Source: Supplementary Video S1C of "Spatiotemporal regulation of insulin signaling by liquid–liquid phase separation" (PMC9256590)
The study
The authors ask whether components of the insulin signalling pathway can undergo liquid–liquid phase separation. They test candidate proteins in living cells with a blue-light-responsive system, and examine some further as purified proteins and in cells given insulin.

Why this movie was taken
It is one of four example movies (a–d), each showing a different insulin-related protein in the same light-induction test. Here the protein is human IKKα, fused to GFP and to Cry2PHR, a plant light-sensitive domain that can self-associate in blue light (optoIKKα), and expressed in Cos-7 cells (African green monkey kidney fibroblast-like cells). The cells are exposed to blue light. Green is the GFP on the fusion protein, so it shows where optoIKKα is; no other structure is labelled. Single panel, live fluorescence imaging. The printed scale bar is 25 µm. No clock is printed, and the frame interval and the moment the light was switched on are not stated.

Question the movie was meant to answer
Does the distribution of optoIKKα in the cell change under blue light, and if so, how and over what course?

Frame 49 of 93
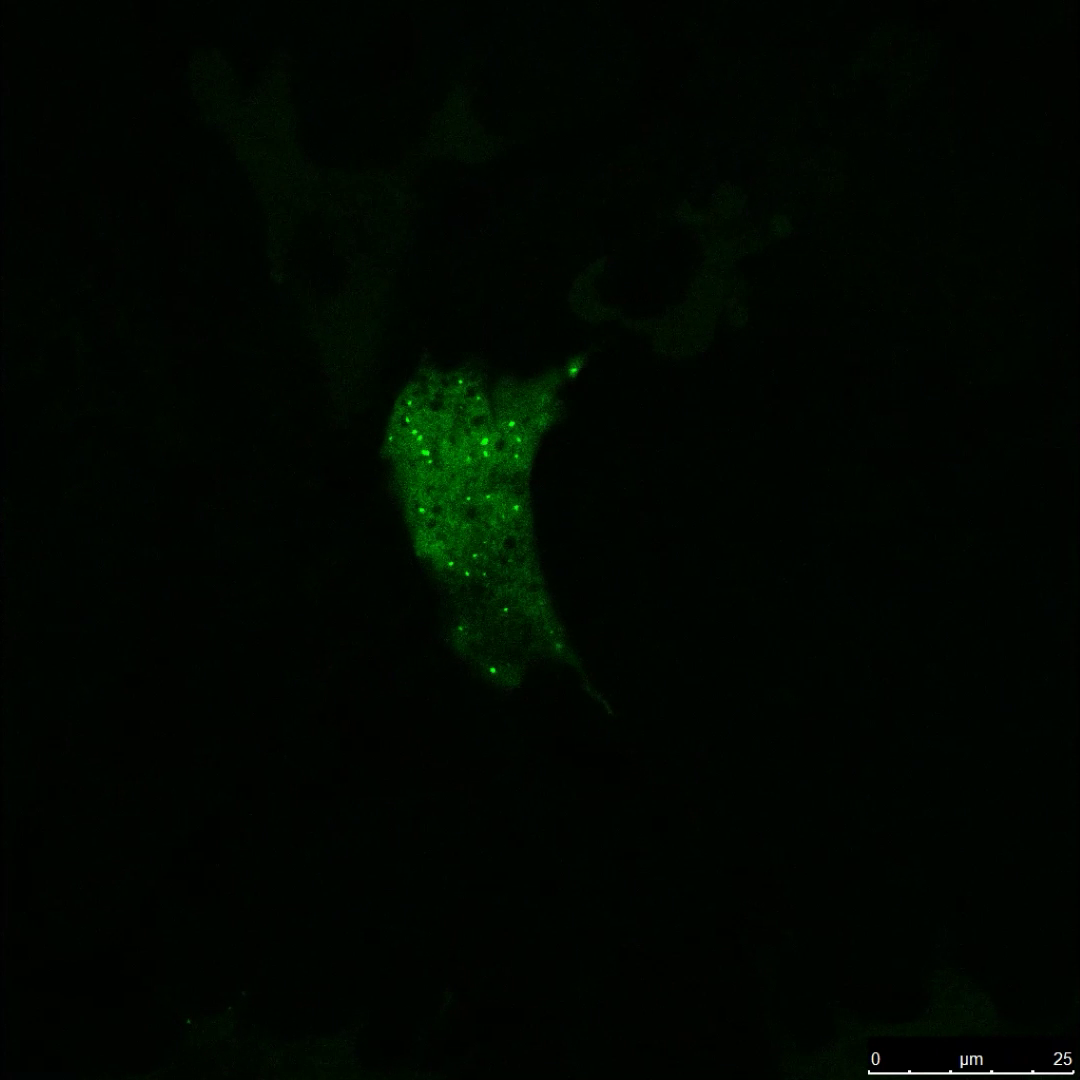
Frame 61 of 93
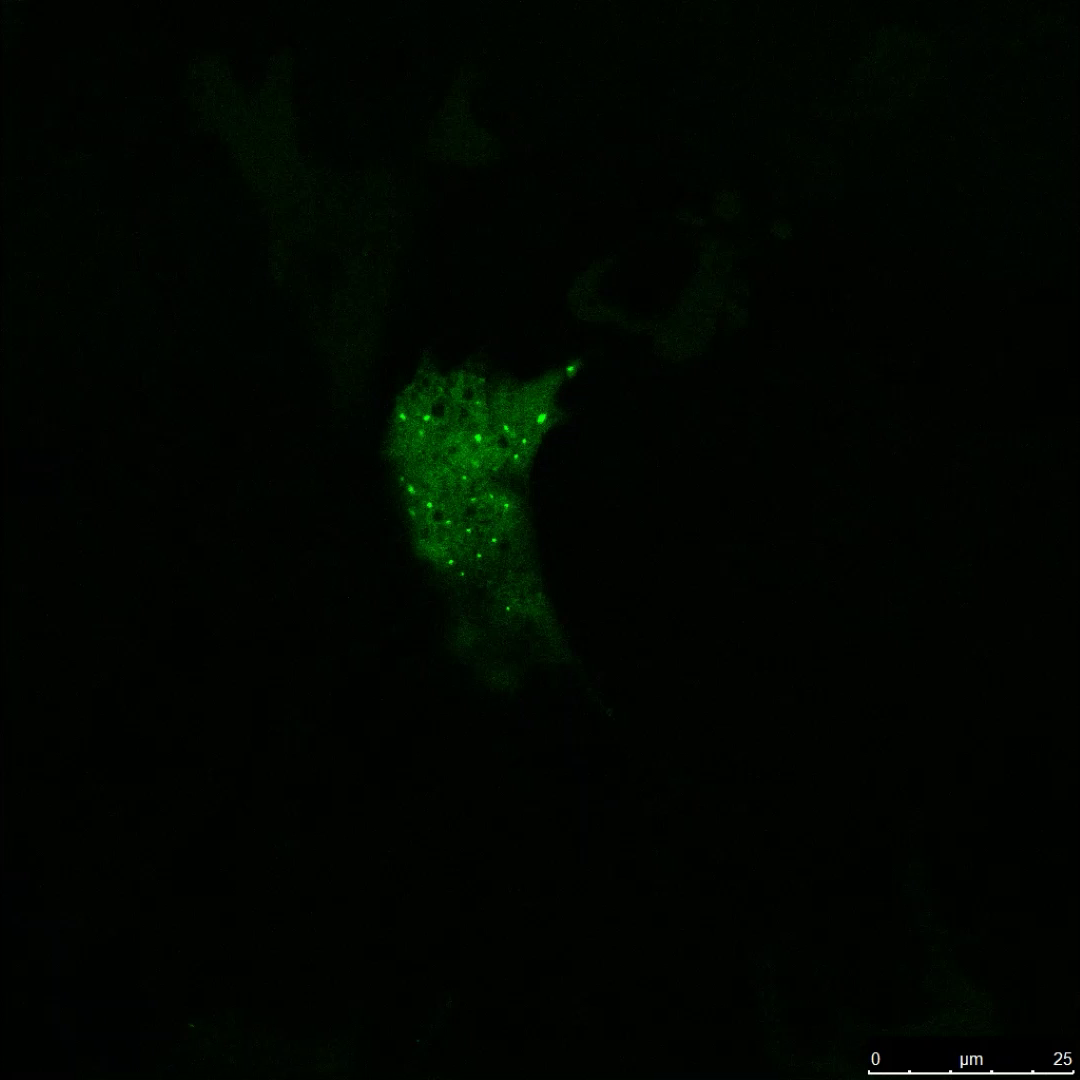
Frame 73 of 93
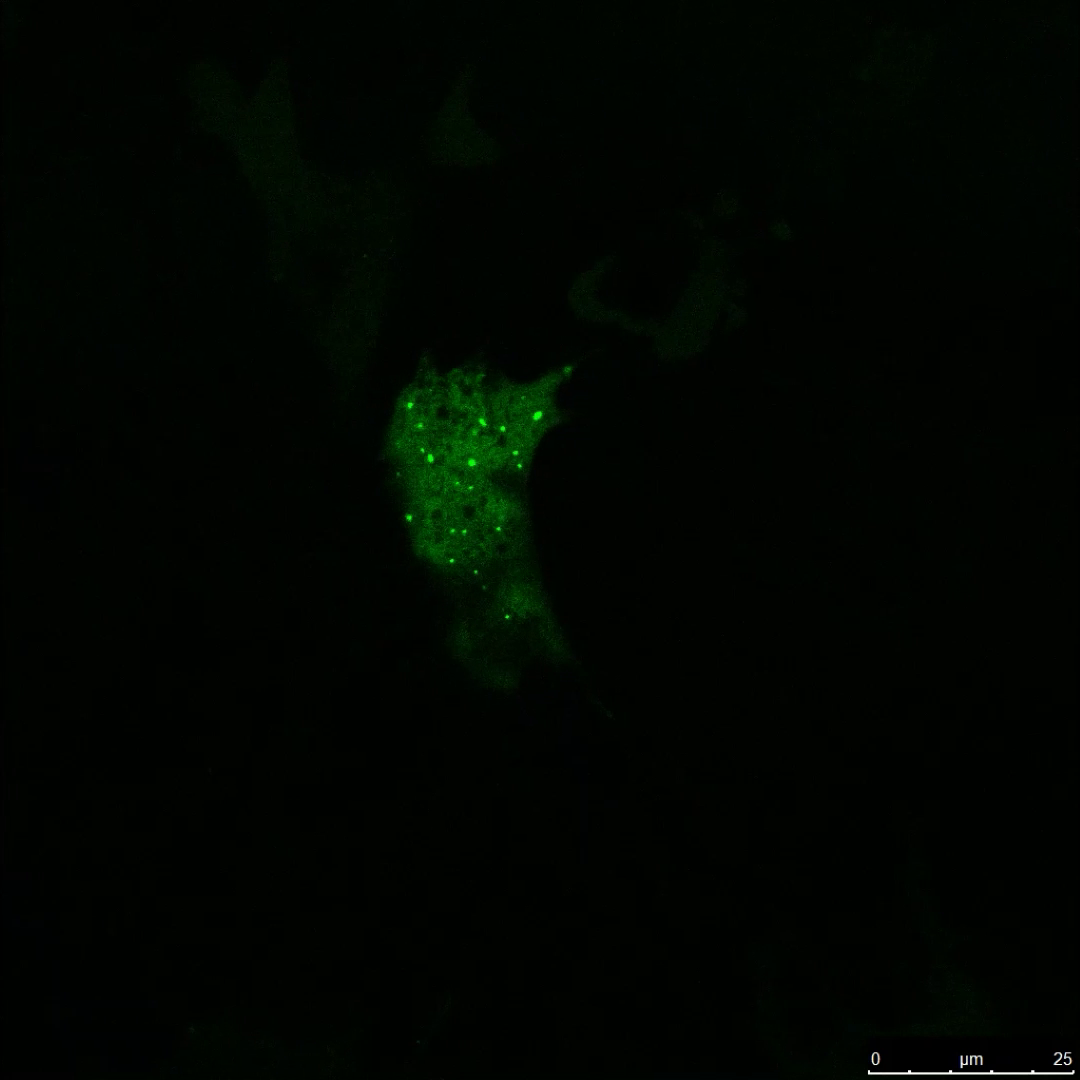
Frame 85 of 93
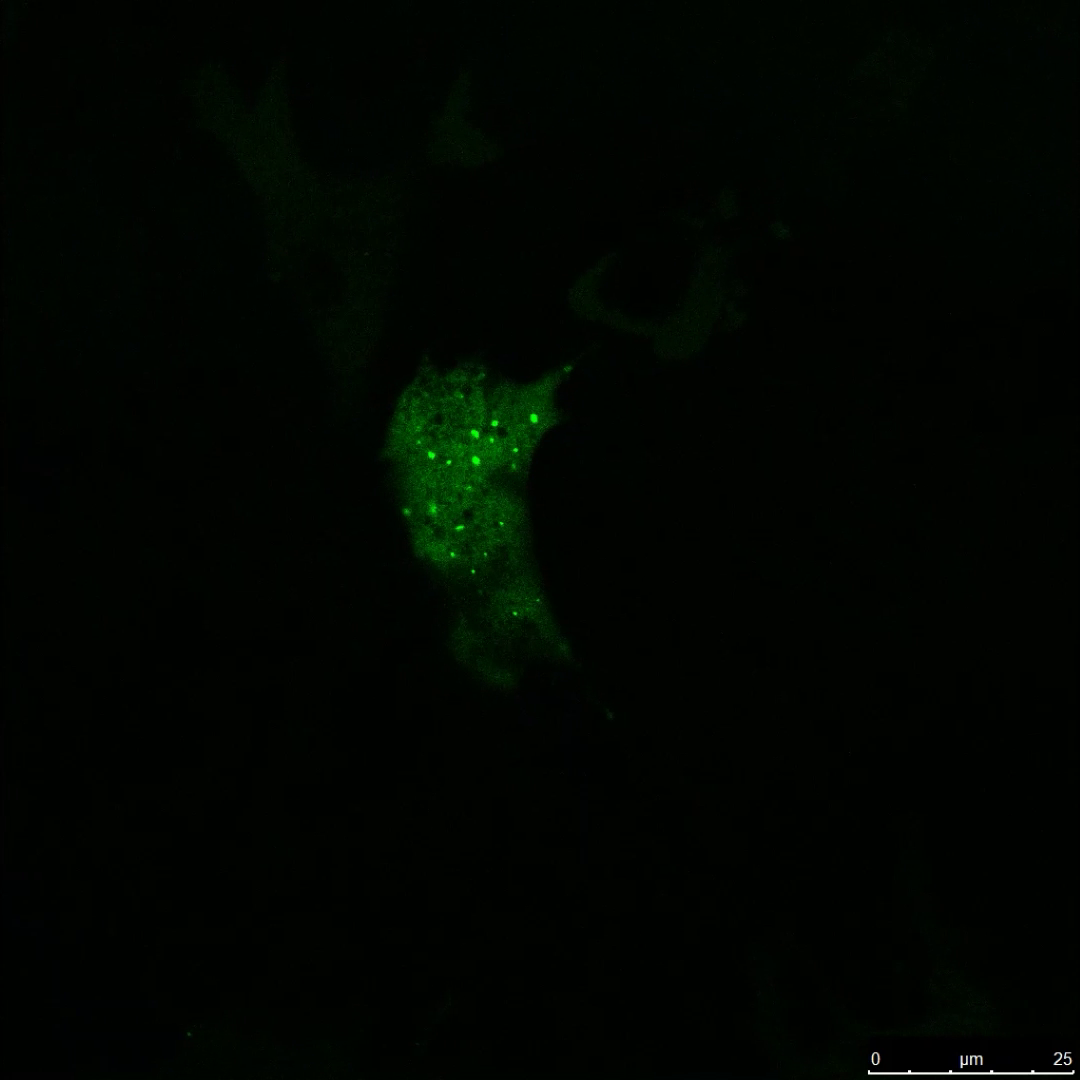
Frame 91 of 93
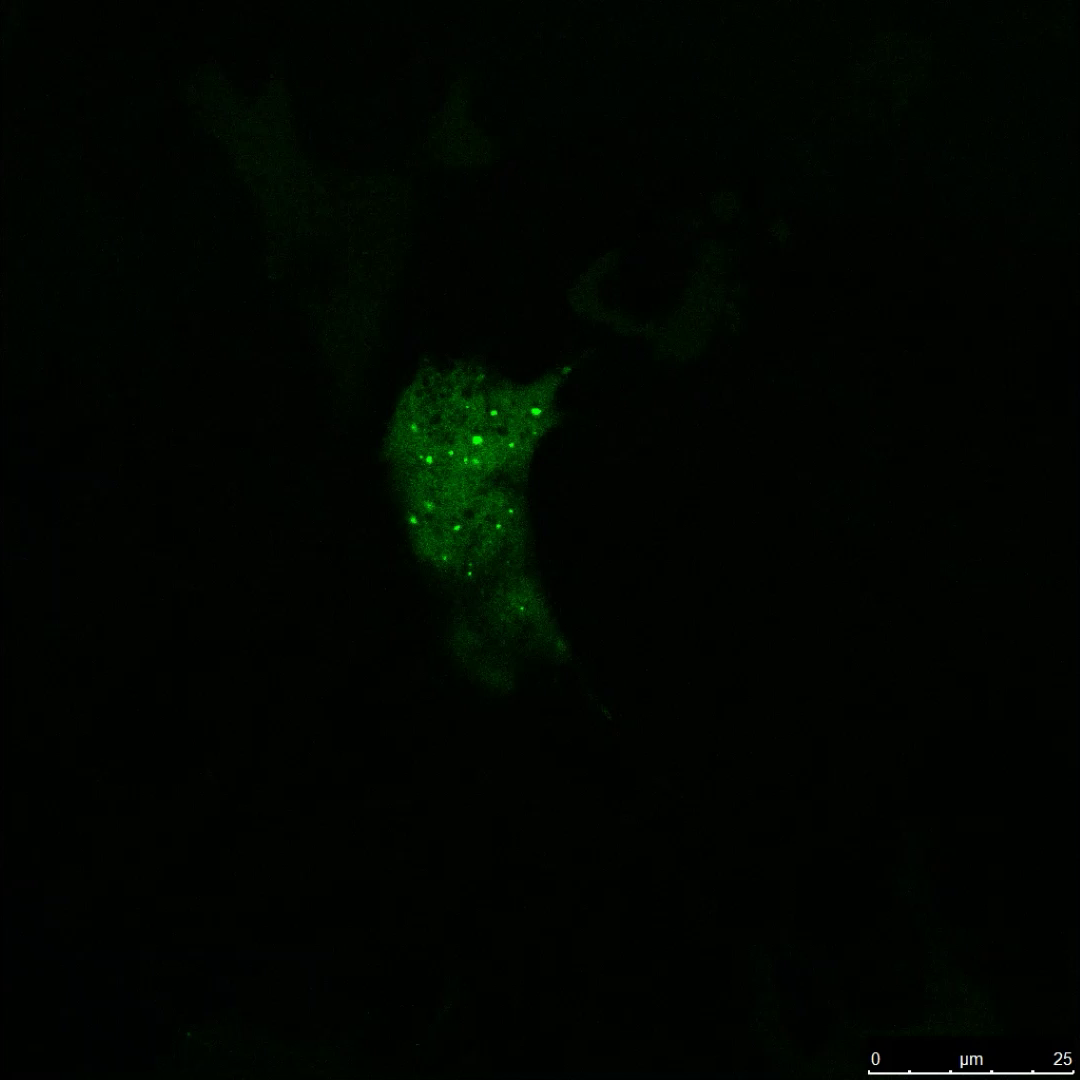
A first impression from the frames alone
The largest optoIKKα bodies stay at fixed sites while smaller puncta rearrange. Seen: the bright body at the protrusion base appears by about frame 52 and stays within roughly 1-1.5 µm of one spot through frame 91. A central site is occupied in most sampled frames from about frame 47 to 91, and a second about 3-4 µm below it is occupied from about frame 73 to 88. Puncta around them change pattern from frame to frame. Inference: the large bodies may be tethered to a membrane, vesicle, adhesion or filament meshwork, or be too large to move through that meshwork. Pinned sites would let assemblies grow by capturing mobile neighbours, so coarsening would be set by place rather than by free droplet collisions. The notes stress mobility and do not describe this split. Larger bodies also diffuse more slowly, so tethering is not required.

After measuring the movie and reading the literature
No evidence that big IKKα spots are anchored
In one cell, three bright light-induced IKKα spots stay within about a micrometre or two of one place, but the smaller spots that can be followed move about as little, so special anchoring of the big ones is not shown; small spots do vanish more often, for reasons the movie cannot tell.

The tests that would settle tethering (3D tracking, markers, drugs) cannot be run on this movie, and one test came out partly for the first reader. With that said, the movie does not show that large optoIKKα bodies are pinned.

There are 31 separate images, each shown three times. All three bodies that the reader named can be followed. The base body wanders 0.59 µm rms over 15 time points and the central one 0.64 µm over 14, though two spots touch at the central site. The lower one is linked back to a dim spot at frame 34.

The claimed contrast is movement. Among spots that can be followed late in the movie, mean squared displacement after one image is 0.29, 0.36 and 0.34 µm² for 11 dim, 15 middle and 3 bright bodies; after four images it is 0.94, 0.93 and 0.92. After eight images the bright ones are lower (0.86 against 1.68), but only 2 bright bodies contribute. Synthetic pinned spots read 0.001 µm², so rigid pinning would have been seen; a tether to a matrix that itself moves would not. Steps show no recoil in any class, so neither tethering nor general confinement is shown.

The reader was right that small puncta change more. Dim spots are lost in 30% of steps and the faintest in 68%, bright ones in 18%. Added synthetic small spots that stay in plane are lost in only 4%, so this is not mere noise. They may leave the optical section, dissolve, merge or jump. Jumping is not excluded: synthetic spots with 0.9 µm steps are lost in 33%, and my linking would understate their speed. New spots near lost ones are hardly more common than by chance.

Dark holes without probe give a mixed comparison: all 62 move like the puncta, the ten deepest move less.

Other proteins give no common rule over 5 regions: one shows brighter bodies moving less, one shows them moving more, three show no clear correlation, though in one of these the brightest tenth moves less.

The source paper shows one optoIKKα still and a FRAP curve, and says that clusters form. Its mobility remark concerns purified droplets. Tracked synthetic condensates elsewhere (PMC10541124) already cover slow movement and coarsening in cytoplasm.

Seen: persistence of three bodies, equal short-term movement, higher loss of dim spots. Inferred: that visibility over time makes the large ones look fixed (about 65%). Untested: tethering, capture, growth in place.

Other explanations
1. Ordinary slower diffusion of larger bodies, with a fast dim subset missed by linking: about 20%. For: real dim loss and lag 8. Against: no excess of bright-dim difference at lags 1 and 4. Radius differs only about 1.5-fold by brightness (inference), so a 35% slowing cannot be excluded.
2. Specific tethering of large bodies: about 8%. For: 14-15 time points in place; flat lag 4 to 8 (0.92 to 0.86). Against: lag-1 movement equals that of dim spots, and angles show no recoil. The needed tests (3D tracks, organelle or cytoskeleton markers, drugs) cannot be run here. A tether to a matrix that itself moves is not excluded: the ten deepest dark holes, without probe, move 0.16/0.49/0.87 µm² at lags 1/4/8, less than the puncta at short lags and equal to the bright bodies at lag 8.
3. Different bodies passing through sites in turn: about 5%; most open for the central site.
4. Focus change: a likely contributor to apparent appearance and growth; lower-body brightness runs from 1,953 to 8,864.
5. Drift, bleaching, splicing as sole cause: about 2%; common motion about 1.1-1.2 µm was removed, images are tripled, not spliced.

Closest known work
PMC10541124 (opened): synDrops tracked in yeast and human cells; droplets move in a confined way, crowding and the cytoskeleton limit mobility, droplet number falls as intensity rises, and simulated diffusivity falls with size. Same: slow synthetic condensates in cytoplasm that become fewer and brighter. Different: I found no sign of confinement by angles, no perturbation, unknown interval. Left as new: only a one-cell description for optoIKKα, without a size rule.
PMC8613291 (passages opened): chromatin hinders coarsening of nucleoli in simulation; nuclear.
PMC9402427 and PMC9889916 (abstracts only): NEMO/IKK condensates with ubiquitin chains; not about position.

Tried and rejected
My own earlier readings that failed: (a) 'confining cytoplasm', dropped because angle cosines are near 0; (b) 'faint spots only drop out through poor detection', dropped because in-plane synthetic spots are lost in 4% and real ones of that brightness in 30%; (c) 'dark holes move exactly as puncta do': true for all 62 dark tracks (0.29/0.83/1.44 after drift removal), some of which may be texture, but the 10 deepest are slower.
Also: first synthetic test, with pinned spots reading falsely high because real puncta were captured, replaced. Next-image re-occupancy rises with brightness; the middle classes (0.55-0.58 µm) equal the bright ones (0.45-0.76). Area as a size measure failed where bodies touch.

